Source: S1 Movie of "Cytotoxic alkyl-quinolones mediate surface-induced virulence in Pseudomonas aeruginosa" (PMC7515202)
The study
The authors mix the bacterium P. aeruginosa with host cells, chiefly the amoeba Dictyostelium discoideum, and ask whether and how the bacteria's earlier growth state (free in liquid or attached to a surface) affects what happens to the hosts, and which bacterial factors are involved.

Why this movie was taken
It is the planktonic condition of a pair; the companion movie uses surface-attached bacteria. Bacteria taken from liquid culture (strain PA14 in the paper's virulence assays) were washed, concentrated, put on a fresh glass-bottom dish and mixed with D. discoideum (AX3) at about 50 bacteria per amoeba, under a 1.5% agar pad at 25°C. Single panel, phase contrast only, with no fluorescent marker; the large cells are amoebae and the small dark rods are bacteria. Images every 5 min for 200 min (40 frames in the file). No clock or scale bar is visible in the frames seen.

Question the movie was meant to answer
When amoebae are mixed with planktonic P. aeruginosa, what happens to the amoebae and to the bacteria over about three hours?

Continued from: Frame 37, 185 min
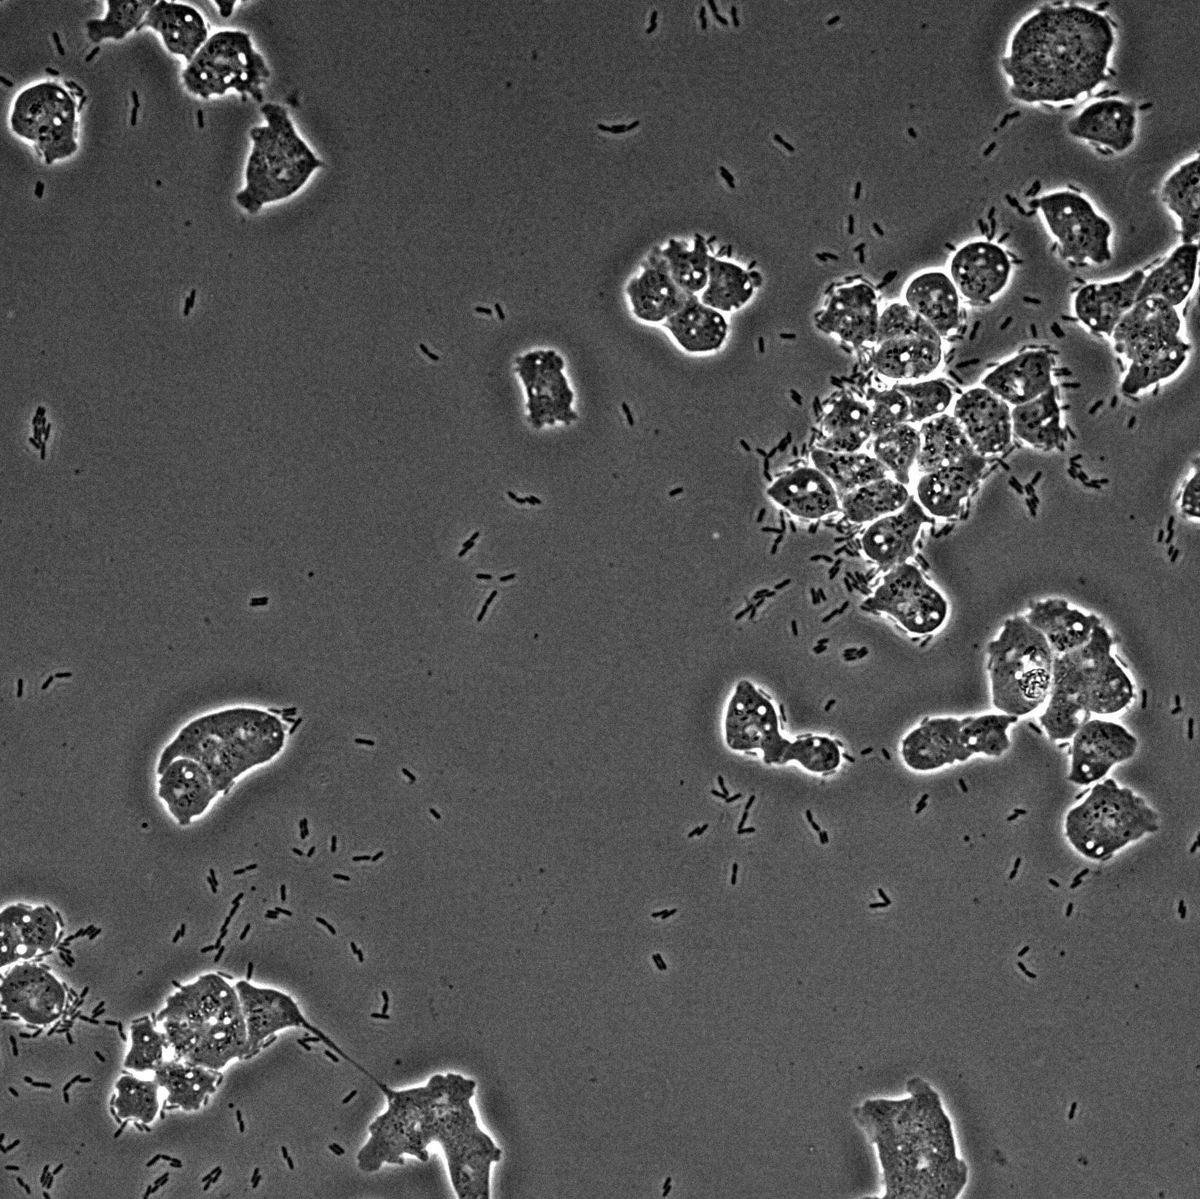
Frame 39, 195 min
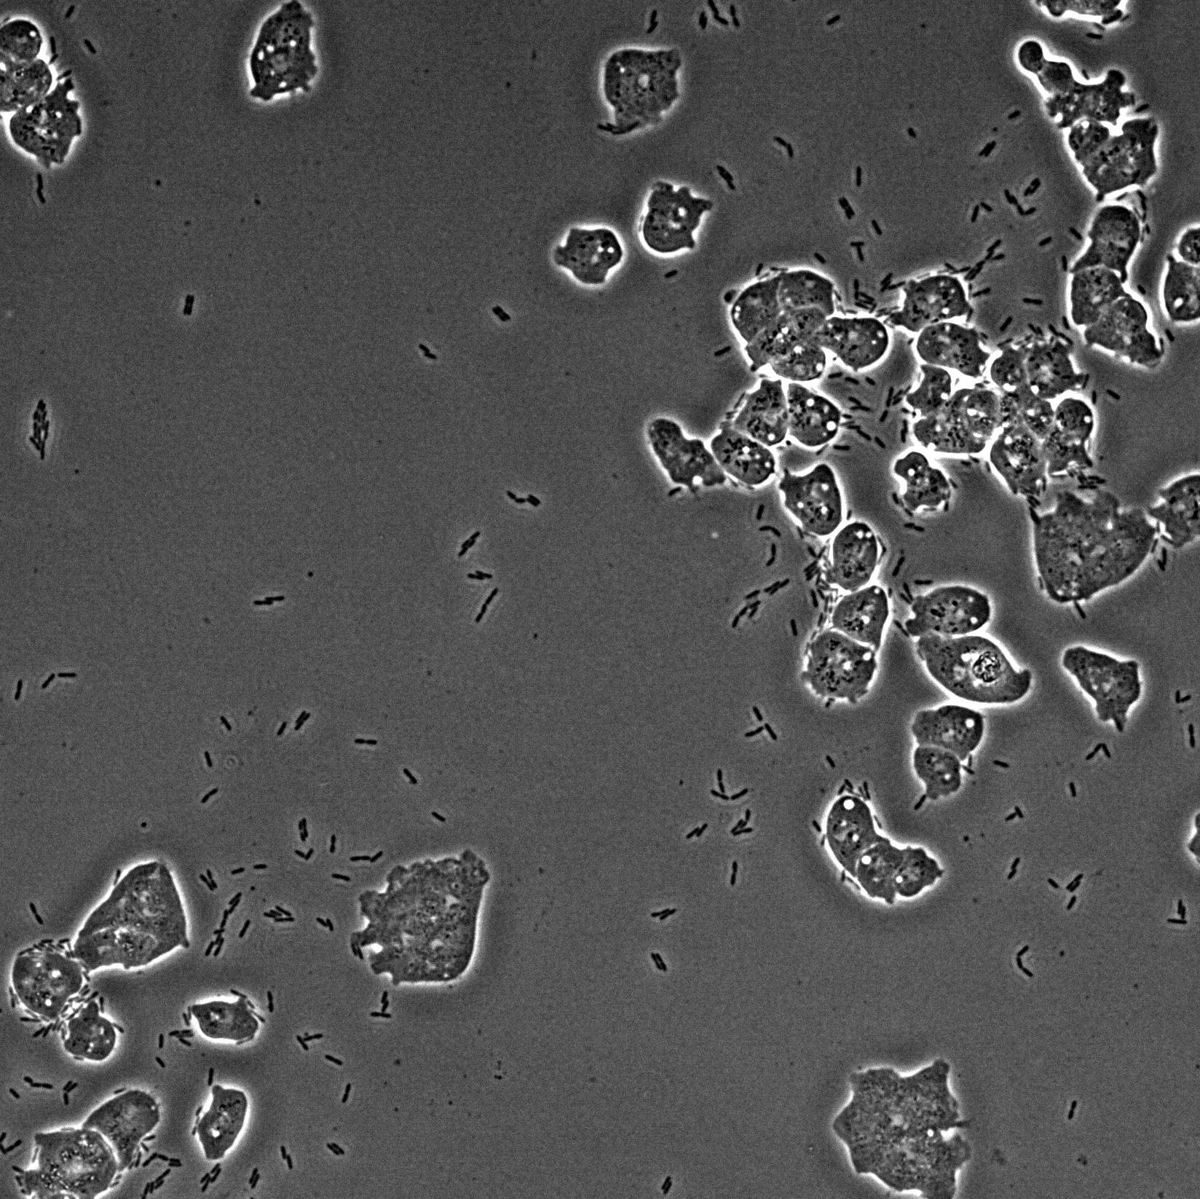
The amoebae have largely consumed the last lawn, and their packed mass has loosened. It opened into two clusters and a chain, and the ground exposed between them holds only scattered rods. Rods merely hidden under or squeezed between cells should have reappeared there, so most were probably eaten. Clearing is still imperfect: the mobile pair at the lower left crawled off its footprint and left several rods behind.

The lower-left cluster became a rosette of about six lobes around a vacuolated centre by 190 min, then dispersed into separate crawling cells, which supports multipolar cytokinesis, although neighbours were mixed in. The giant half's thread had broken by 190 min, and it respread into a scalloped sheet. The spiky disc at the upper right became ragged and then entered a crowded chain, so its division is unproven.

Over 195 min I saw no lysis or lasting arrest. These planktonic bacteria mostly served as food, while the hosts fed and divided; later killing isn't excluded.

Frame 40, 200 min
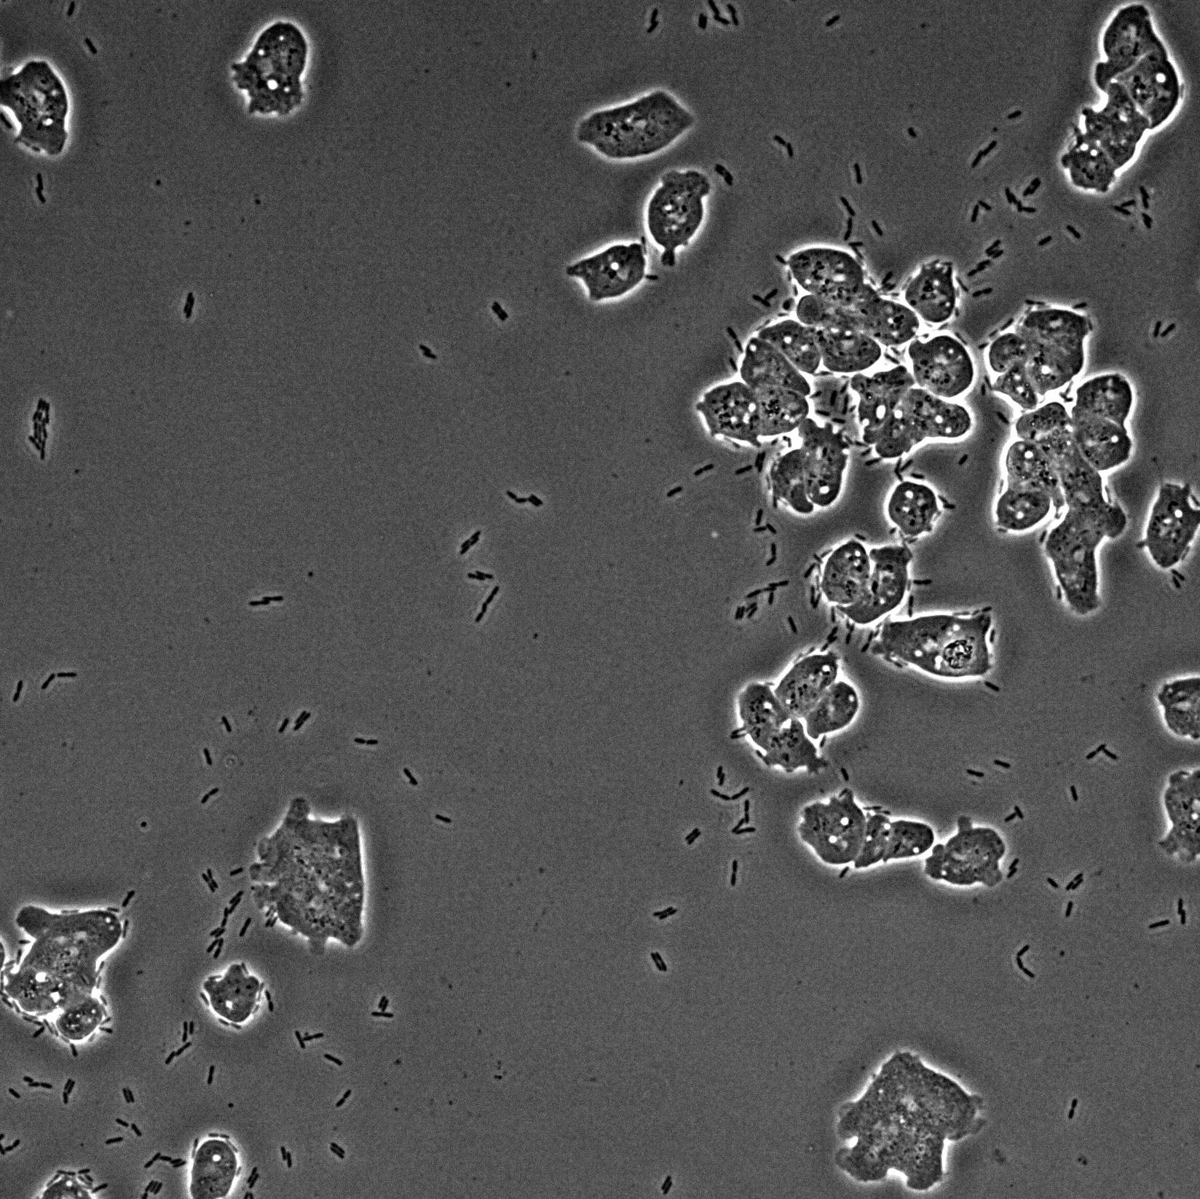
The amoebae stay motile and keep foraging to the end, but they reshuffle rather than disperse. The column below the former lawn has broken into small groups, while other cells have packed together, trapping a few rods in a pocket. They may be gathering on the last prey or simply adhering to each other; five minutes cannot tell.

A large, vacuole-poor cell beside the right-hand cluster has drawn into a long body threaded between its neighbours, with no visible furrow. In the lower left, a broad scalloped amoeba has crawled ragged-edge-first over scattered rods, leaving mostly bare ground behind; the rods beneath it are not yet proven eaten. The nearby mobile pair again left rods in its footprint, so capture remains incomplete.

No amoeba visibly lyses or arrests. Over 200 min, planktonic P. aeruginosa served mainly as prey: roughly nine-tenths of the free rods in view are gone. The survivors are not inert, since isolated rods have about doubled since 82 min, but grazing outran that growth. Delayed toxicity isn't excluded, and this movie alone cannot show what surface attachment changes.

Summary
Crawling Dictyostelium amoebae graze bacteria by extending actin-rich fronts and phagocytic cups, while rods pinned under agar stay in place until reached. From 5 min the amoebae moved and reshaped; by 21-31 min bare footprints had merged into cleared areas, making ingestion the best explanation. Large amoebae multiplied in two ways. Some tore apart on thin threads (21-67 min; the giant's half at 159 min). Others rounded, became spiky and split, sometimes into four at once (67-77 min); the giant itself divided by 97 min. A lobe torn off the giant at 67 min divided in turn by 103 min.

By 103 min few dense patches remained. Amoebae then converged on the last lawn (128-179 min), eating rods but also herding them into bands, and by 195 min had largely consumed it. About nine-tenths of the free rods in view were gone by 200 min. Surviving bacteria grew: they barely changed for the first 40 min, then lengthened, doubling in roughly 100 min from about 80 min on. Isolated rods that were single at 103 min are doublets at the same sites by 169 min, but grazing far outpaced this. I saw no amoeba lysis or lasting arrest.

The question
Amoebae mixed with planktonic P. aeruginosa stay alive, feed and divide, while the bacteria serve mainly as prey. The movie answers this clearly for the amoebae in view: they remain motile from 0 to 200 min, and their divisions, at 67-77 and 97-103 min for example, argue against strong poisoning. For the bacteria it answers well but incompletely: 0, 31, 103 and 200 min show the lawn disappearing, but phase contrast cannot count ingested rods or show their death. Scattered rods persist and grow. Delayed killing isn't excluded. The companion movie with surface-attached bacteria gives the contrast: there most amoebae round up and stop by about 70-80 min, many lyse between about two and three hours, and the rods are not cleared. That shows what poisoning looks like in this assay and that it is absent here. One field of each condition fits an effect of prior surface attachment but cannot establish its cause.

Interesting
First, large amoebae divide both by multipolar cytokinesis and by traction-driven tearing. This could let multinucleate cells return to normal size; the torn lobe that later divided very probably held a nucleus. I am fairly confident of both modes, but not of nuclear number. Labelled histone and myosin II would distinguish mitotic furrows from tearing; myosin II-null cells would test its contribution.

Second, amoebae converge on the last dense lawn (128-179 min) and remain clustered at 200 min. They may follow bacterial folate, or simply slow on prey and adhere to each other. The gathering is clear, its cause uncertain. Tracking cells in a uniform folate background would test this better than folate-receptor mutants, because that receptor, fAR1, also serves bacterial uptake (PMC5969738).

Third, late amoebae leave rods behind and carry others along their flanks (159-200 min). Feeding may be saturated, or rods may become harder to capture after hours against a surface. Reduced uptake is moderately likely, its cause a guess. Fluorescent rods could measure uptake when fresh amoebae meet aged rods, and fed amoebae meet fresh rods.

